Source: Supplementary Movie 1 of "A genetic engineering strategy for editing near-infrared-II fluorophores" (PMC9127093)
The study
The authors make fragments and recombinant variants of human serum albumin in yeast, combine them with cyanine dyes, and test the complexes as near-infrared-II (NIR-II) contrast agents in living mice.

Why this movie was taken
It is part of the tests of how the complex IR-783@TDIII behaves in the circulation. TDIII is an engineered protein made of three copies of albumin domain III; IR-783 is a commercial cyanine dye. The complex was injected into healthy mice. Mice were anaesthetised and shaved, excited with an 808 nm laser and filmed with an InGaAs camera. The cyan colour is presumably a display colour for NIR-II fluorescence; brighter means more signal from the dye. The frames seen show one whole-body view, labelled "Pulsation of the heart at 3 h p.i." (post injection). The paper also mentions magnified (2.5×) hindlimb vessel imaging with this movie; whether it is in this file is unsure. Mouse strain, frame interval and scale are not given for this movie.

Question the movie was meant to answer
Where in the body is the dye signal at this time after injection, and does it change from frame to frame?

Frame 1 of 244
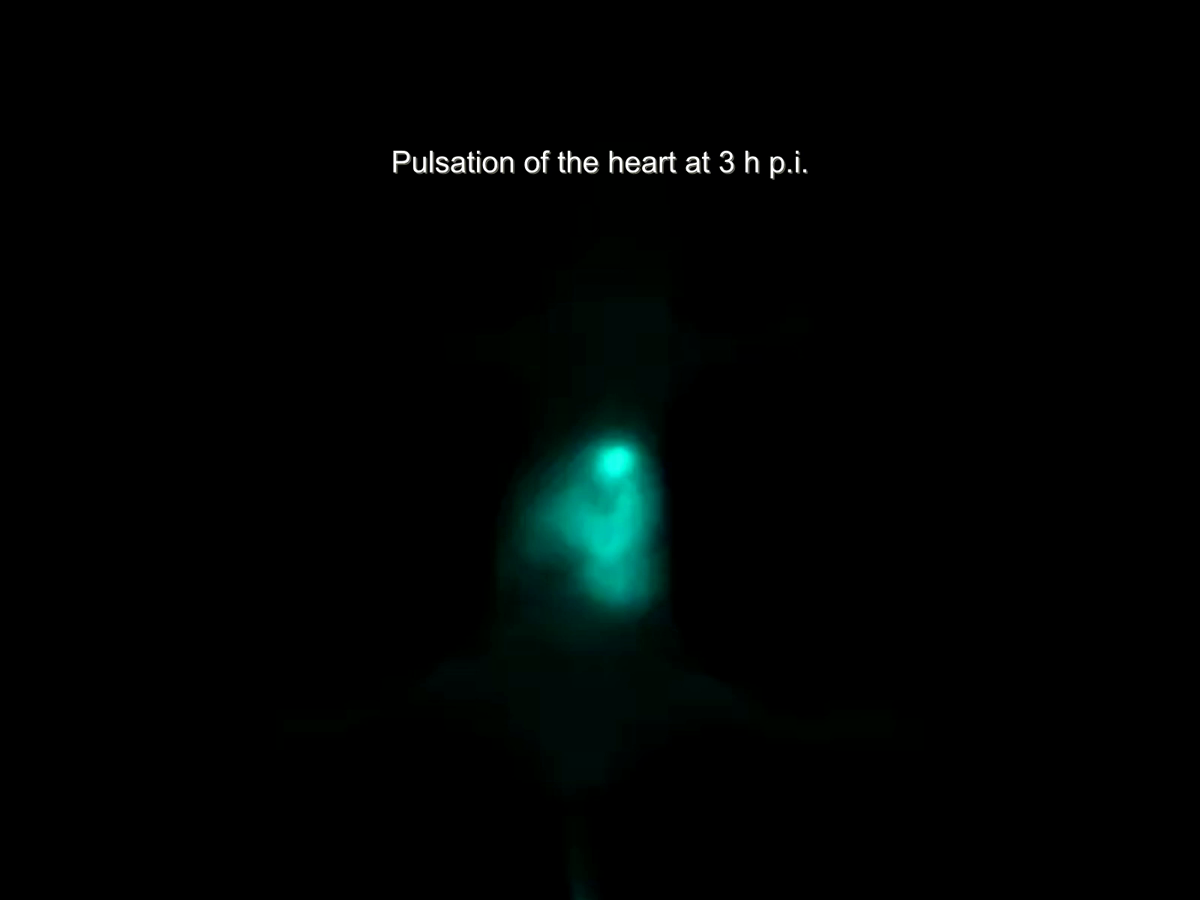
An anaesthetised mouse carries IR-783@TDIII, a cyanine dye held by three linked copies of albumin domain III, and the dye's NIR-II fluorescence reports where the complex, or dye released from it, has gone. In other work, domain III binds chloride-bearing cyanines such as IR-783 covalently and brightens them, but a single domain carrying the related IR-780 is small enough to leave through the kidney (PMC9254253). Linking three copies probably slows that loss. FcRn, the receptor that rescues albumin from lysosomes, may help less here: domain III holds its main binding site, but mouse FcRn binds human albumin weakly (PMC6168492). Meanwhile the liver takes up some dye for excretion in bile. The film tests whether enough remains at 3 h to show the heart beating.

At this moment the trunk holds most of the detectable dye. A compact, brightest focus in the chest is probably the heart, consistent with the title and with a large pool of labelled blood close to the surface. Behind it, a broad lobed signal fits the liver, which may combine blood in its sinusoids with dye taken up by hepatocytes; its rear part could include gut or spleen. The head, limbs and pelvis are nearly dark at this display setting, so their thinner vessels may still carry dye. The faint tail signal could be vessel blood or injection residue. One frame cannot show pulsation.

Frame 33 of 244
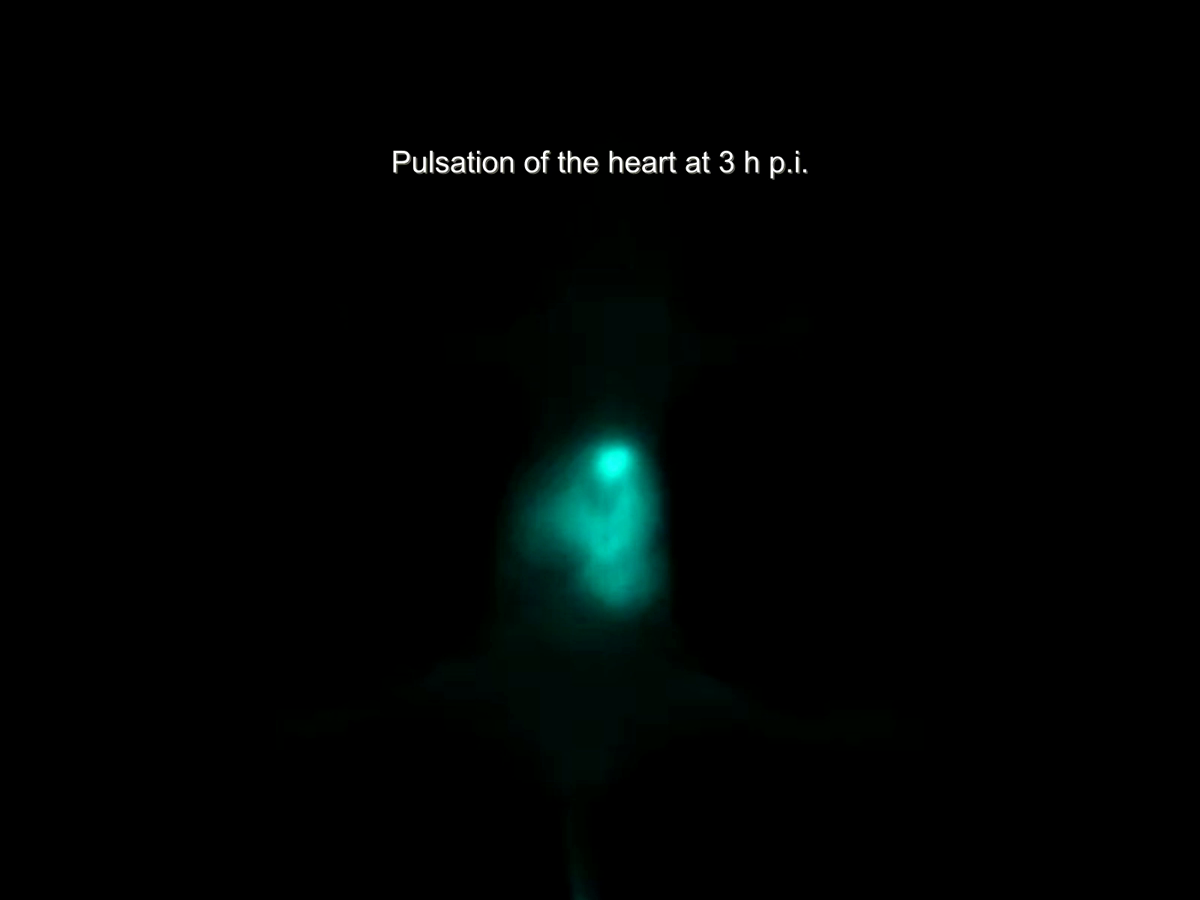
The heart focus swells and shrinks in a regular alternation, reaching a full state three times about 11 movie frames apart, with smaller states between. It has just come down from the third full state, so its size is close to that at the start and there is no trend. When full, its centre also lies slightly nearer the tail. A beating heart could do this, since each contraction changes the volume and shape of the labelled blood pool beneath the chest wall. Breathing is an equally good candidate, because the diaphragm moves heart and liver together, and the probable liver brightens when the heart is full, its rear edge moving slightly tailward. An anaesthetised mouse heart typically beats several times a second and breathing is slower, but each camera image is held for several movie frames and the true interval is unknown, so only three or four images cover a cycle and a faster beat could appear as this slower one.

No dye visibly moves from one organ to another, and the limbs and head stay dark. This fits clearance and hepatic uptake being slow compared with this interval. The heart's centre already reaches the top of the display range, which hides part of any brightness pulse.

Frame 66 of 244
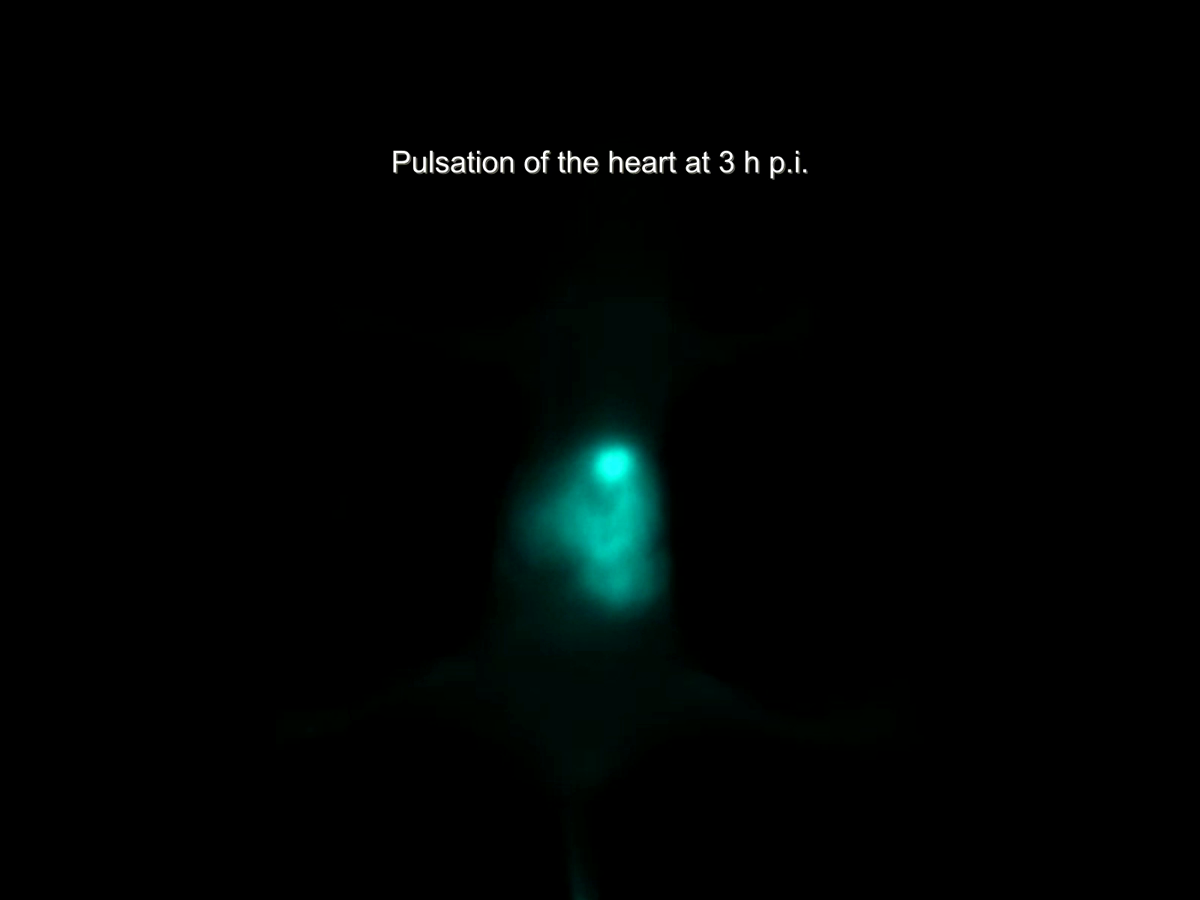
The probable heart keeps cycling between a compact state and a fuller one, refilling about three times in this interval, and it is full again now. Its centre sits slightly nearer the tail each time it is full. Because these changes reverse, they point to a moving blood pool rather than dye building up. Filling in diastole would enlarge the labelled blood volume and ejection in systole would shrink it. The chambers may also move closer to the chest wall, where less tissue scatters the light.

The abdomen does not stay out of this. The probable liver brightens by several percent whenever the heart is full, the rear lobe brightens too, and its tailward edge moves slightly back, while the pelvis stays steady. One mechanical cycle therefore carries both organs. Breathing could do this through the diaphragm; a heartbeat could do it only if the heart pushes or pulses the liver noticeably. Each cycle is covered by only three or four camera images, so no rate can be given.

Underneath the cycle, the liver's signal falls by about 4% when full states are compared. That loss is too small to assign to clearance, since bleaching or changed illumination or display could cause it.

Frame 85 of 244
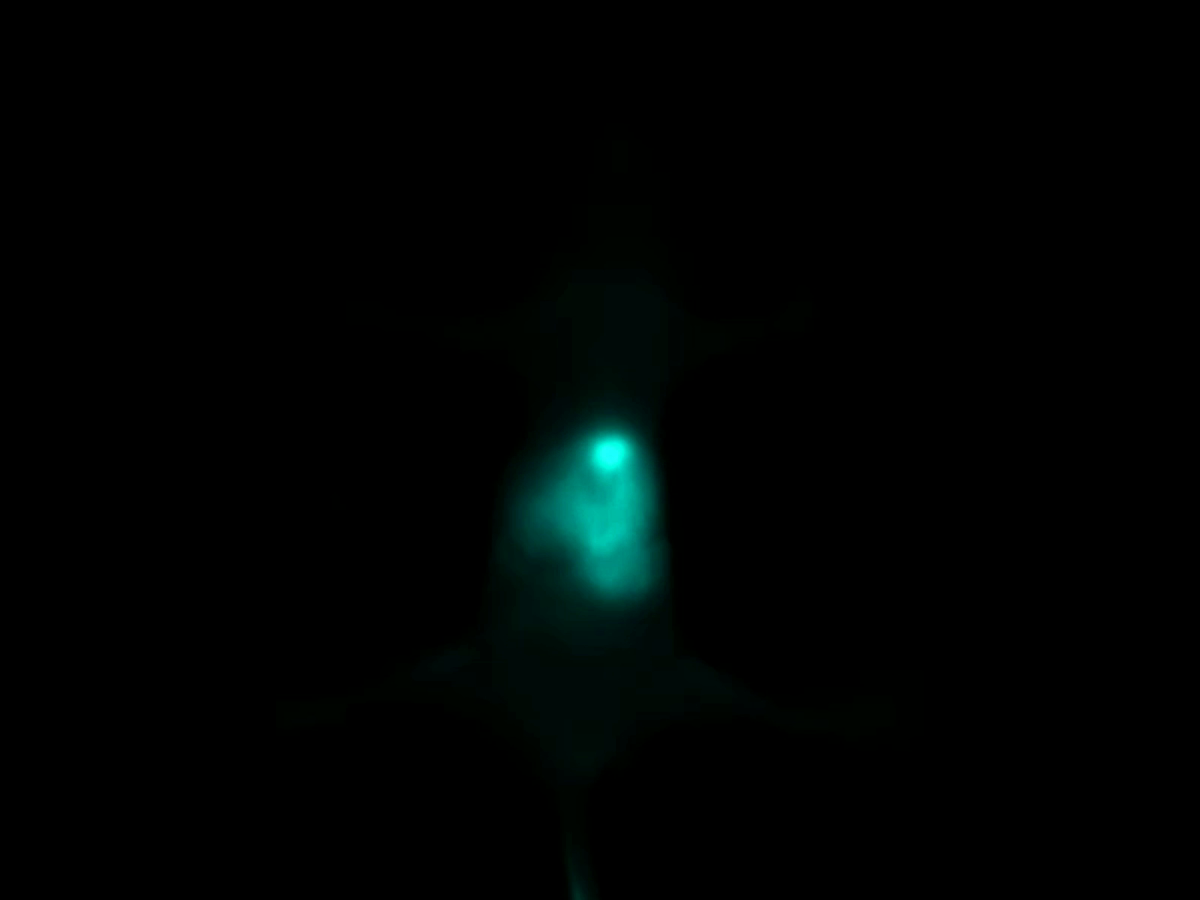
The mouse makes a two-part movement that looks like a deep breath or sigh. First, soon after mid-interval, the heart and the probable liver slide toward the tail together, by about a fifth of the heart's width, while the pelvis and hindlimbs hold still. A diaphragm descending in a deep inspiration would carry the organs this way. They then return, and at the end the whole animal jerks toward the head by about a quarter of the heart's width, with the faint pelvis and hindlimbs moving too. Forceful expiration or a gasp rocking the anaesthetised body would fit this second part; a small postural movement is also possible. A pure stage or camera shift would not explain the earlier slide, which left the pelvis in place.

Around this, the heart narrows, fills, and narrows again. It is now at its broadest and brightest so far, perhaps because the chest has been pressed toward the surface, so this extra brightness should not be read as simple filling.

The rear abdominal lobe looks dimmer and less distinct, which probably reflects changed depth or angle in the body rather than dye lost so quickly.

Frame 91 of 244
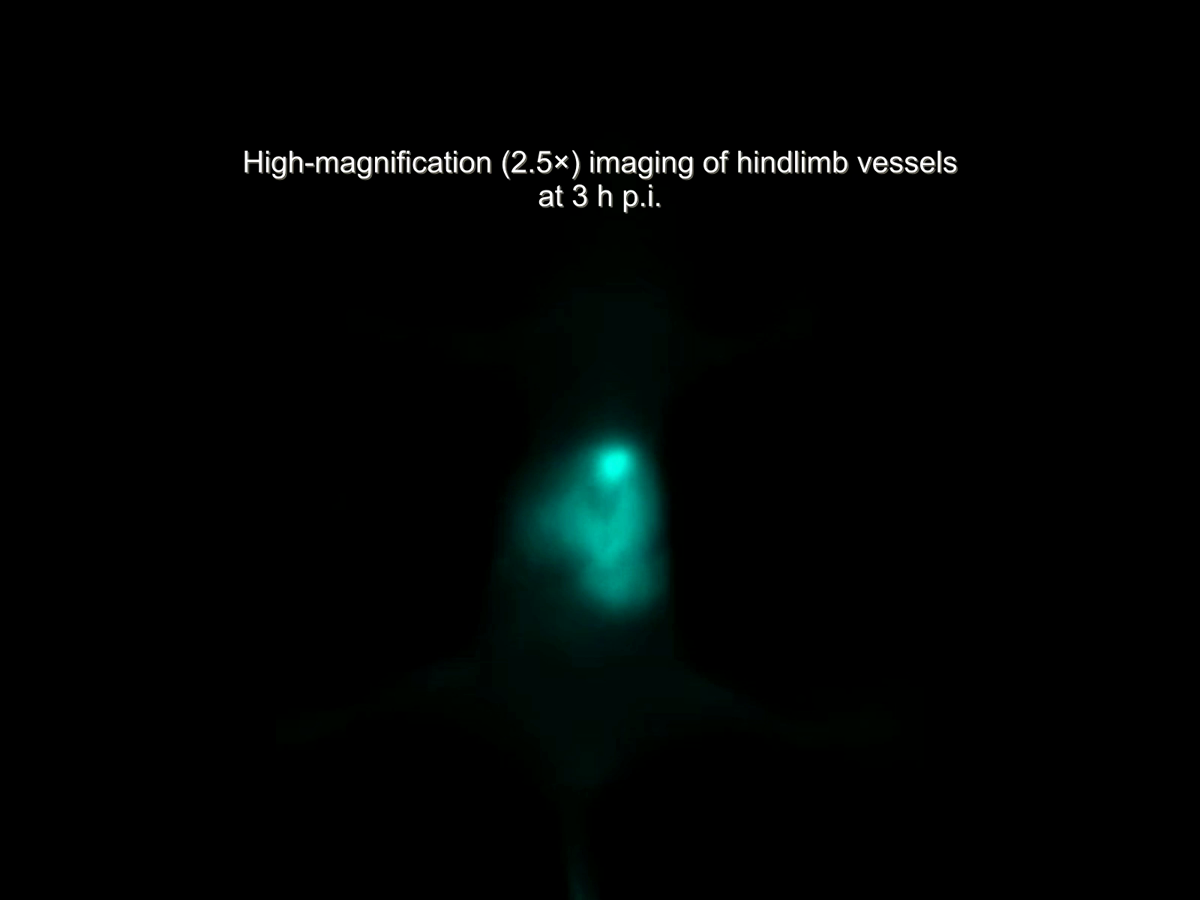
The mouse's body settles back toward the tail end, undoing the jerk seen just before. The return comes in two steps: the trunk moves part of the way and pauses, then the probable heart, the liver signal and the faint hindlimb outlines reach roughly their former places at the end. This reversal fits a deep breath or gasp rocking the anaesthetised animal better than a lasting change of posture or stage position.

During the first step the heart is drawn out along the body axis and the front and rear abdominal lobes blend together; once the body is back, the heart is compact and the lobes are separate again. Because heart and abdomen smear along the direction of travel at the same moment, the body was probably still moving while that image was exposed. The stretched heart should therefore not be taken as a stage of ventricular ejection, nor the blended lobes as a change in the liver. The rear lobe's renewed distinctness supports geometry over dye loss.

The caption now announces magnified hindlimb vessels, but the view is still whole-body and the hindlimbs remain nearly dark, so it does not yet show whether their vessels carry dye.

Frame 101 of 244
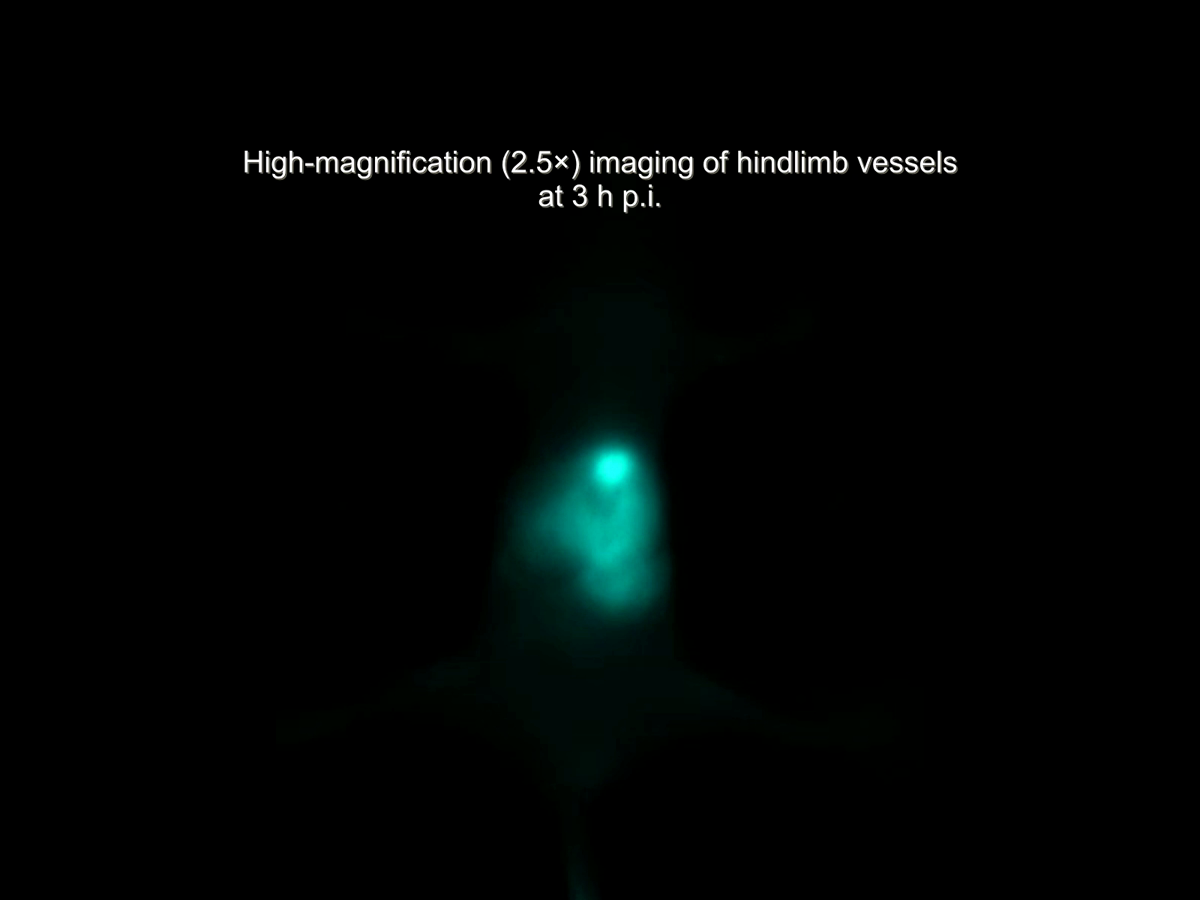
The probable heart goes through two more rounds of change while the rest of the mouse lies still. Its blood pool turns fuller and brighter, narrows again, and is now broad and round, sitting slightly nearer the tail. The pelvis and hindlimbs hold their place, so whole-body rocking cannot explain this. Repeated filling and ejection of blood carrying the dye remains a possible explanation, although the camera images may skip beats and give no rate.

Breathing probably adds to it. The probable liver brightens with the heart in both fillings and dims in between. In the latest fuller state, the rear lobe also moves clearly toward the tail and the front part of the liver meets it at a clearer notch, as a descending diaphragm could cause. That movement is smaller in the first filling, so the size of the diaphragm's movement may vary from cycle to cycle.

Neither organ shows a clear gain or loss of dye over this short interval, and despite the caption the hindlimb vessels are still not resolved.

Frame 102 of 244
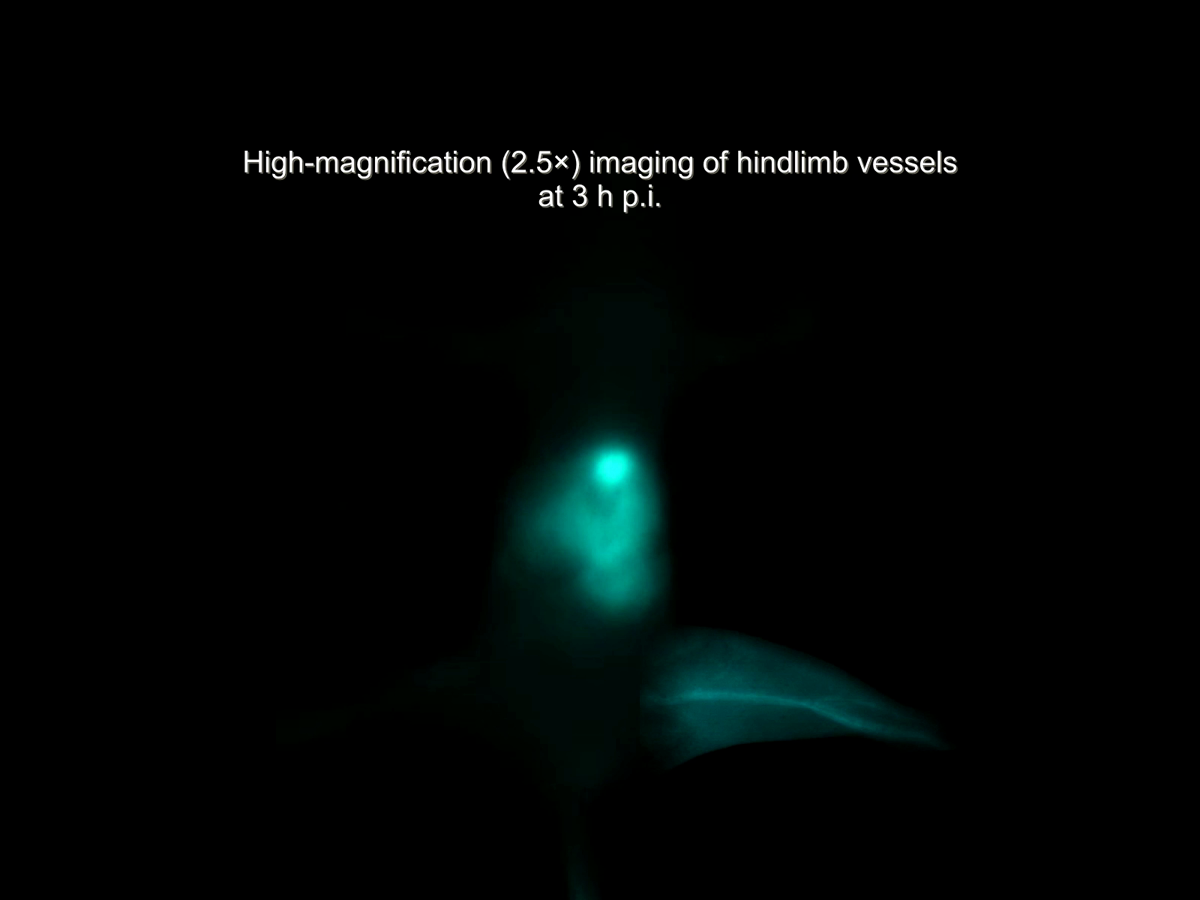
The hindlimb proves to carry dye in its blood vessels 3 h after injection. A separately magnified view of the limb has been laid over the body, so its sudden brightness is not dye arriving, and cannot be compared with the trunk. One main vessel runs from the groin side toward the foot and divides partway along, with a stronger branch and a fainter one. This course fits the femoral vessels continuing into the saphenous and popliteal branches. Artery and vein lie side by side here, so the line probably blends both.

The vessel stands out from a diffuse glow in the surrounding limb, so part of the dye is still in circulating blood, as expected if TDIII slows its escape. The glow could come from muscle and skin capillaries, scattered light, or dye that has leaked into tissue. The earlier darkness of the limbs therefore did not mean dye was absent. The heart and probable liver show little change.

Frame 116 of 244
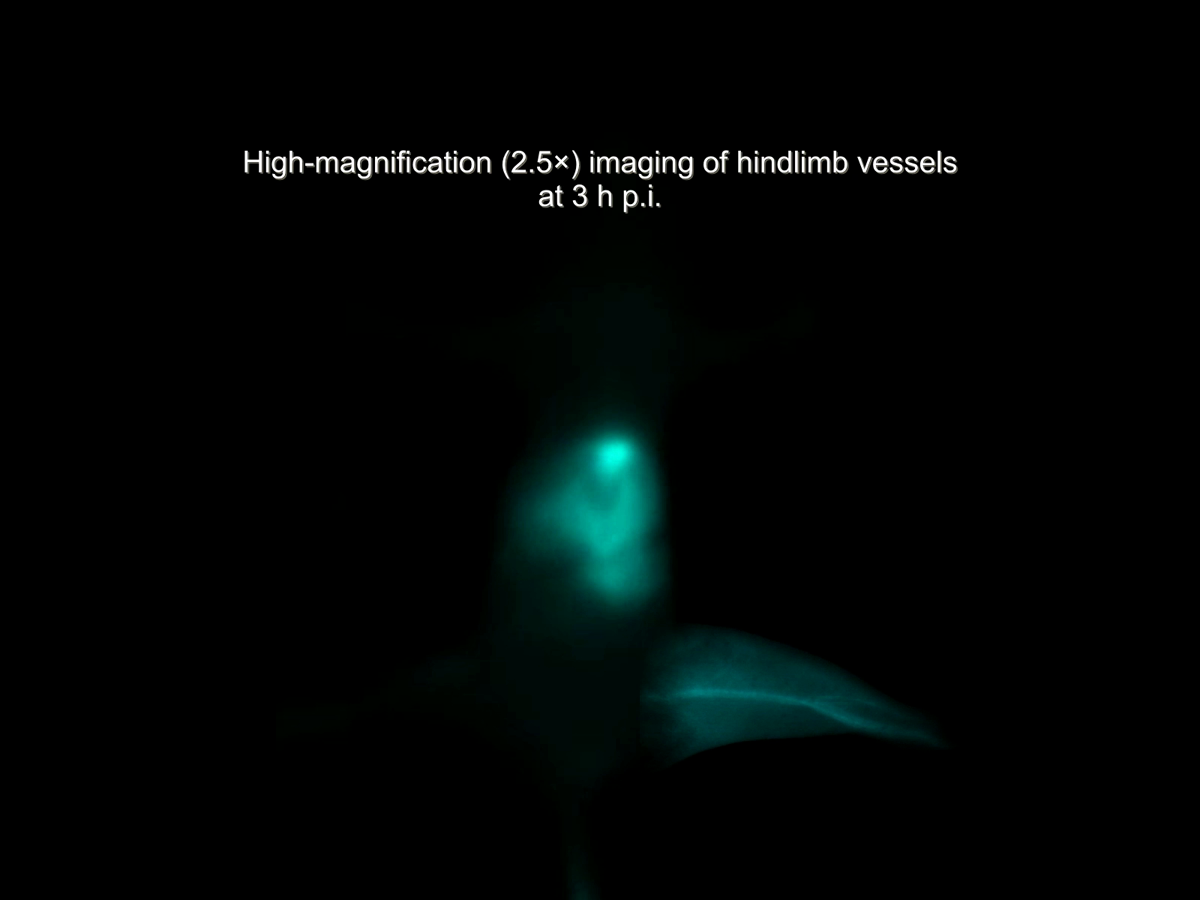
The mouse repeats the two-part movement seen around frame 85. First the heart becomes full and round and the rear abdominal lobe slides clearly toward the tail, while the limbs stay still. Then, late in the interval, the whole body rocks toward the head: the probable heart, the liver signal and the faint opposite hindlimb shift together. Its recurrence in the same order, after an earlier return, makes a one-off jolt less likely and favours intermittent deep breaths, with the diaphragm descending before the body is rocked. The darker gap between heart and liver opens more clearly at the end, when the heart is also small.

Before this, the heart narrowed and tilted, then became round again, and the abdomen dimmed and brightened with it. Emptying and refilling of the labelled blood pool could contribute, but the shared change points to breathing as well.

The magnified hindlimb moves only slightly, and its main vessel keeps its course, branches and brightness, with no clear pulse or widening. Because this view may have been recorded separately, its timing cannot be matched to the heart. The vessel's contrast persists, so dye is not visibly leaking into the limb over this interval.

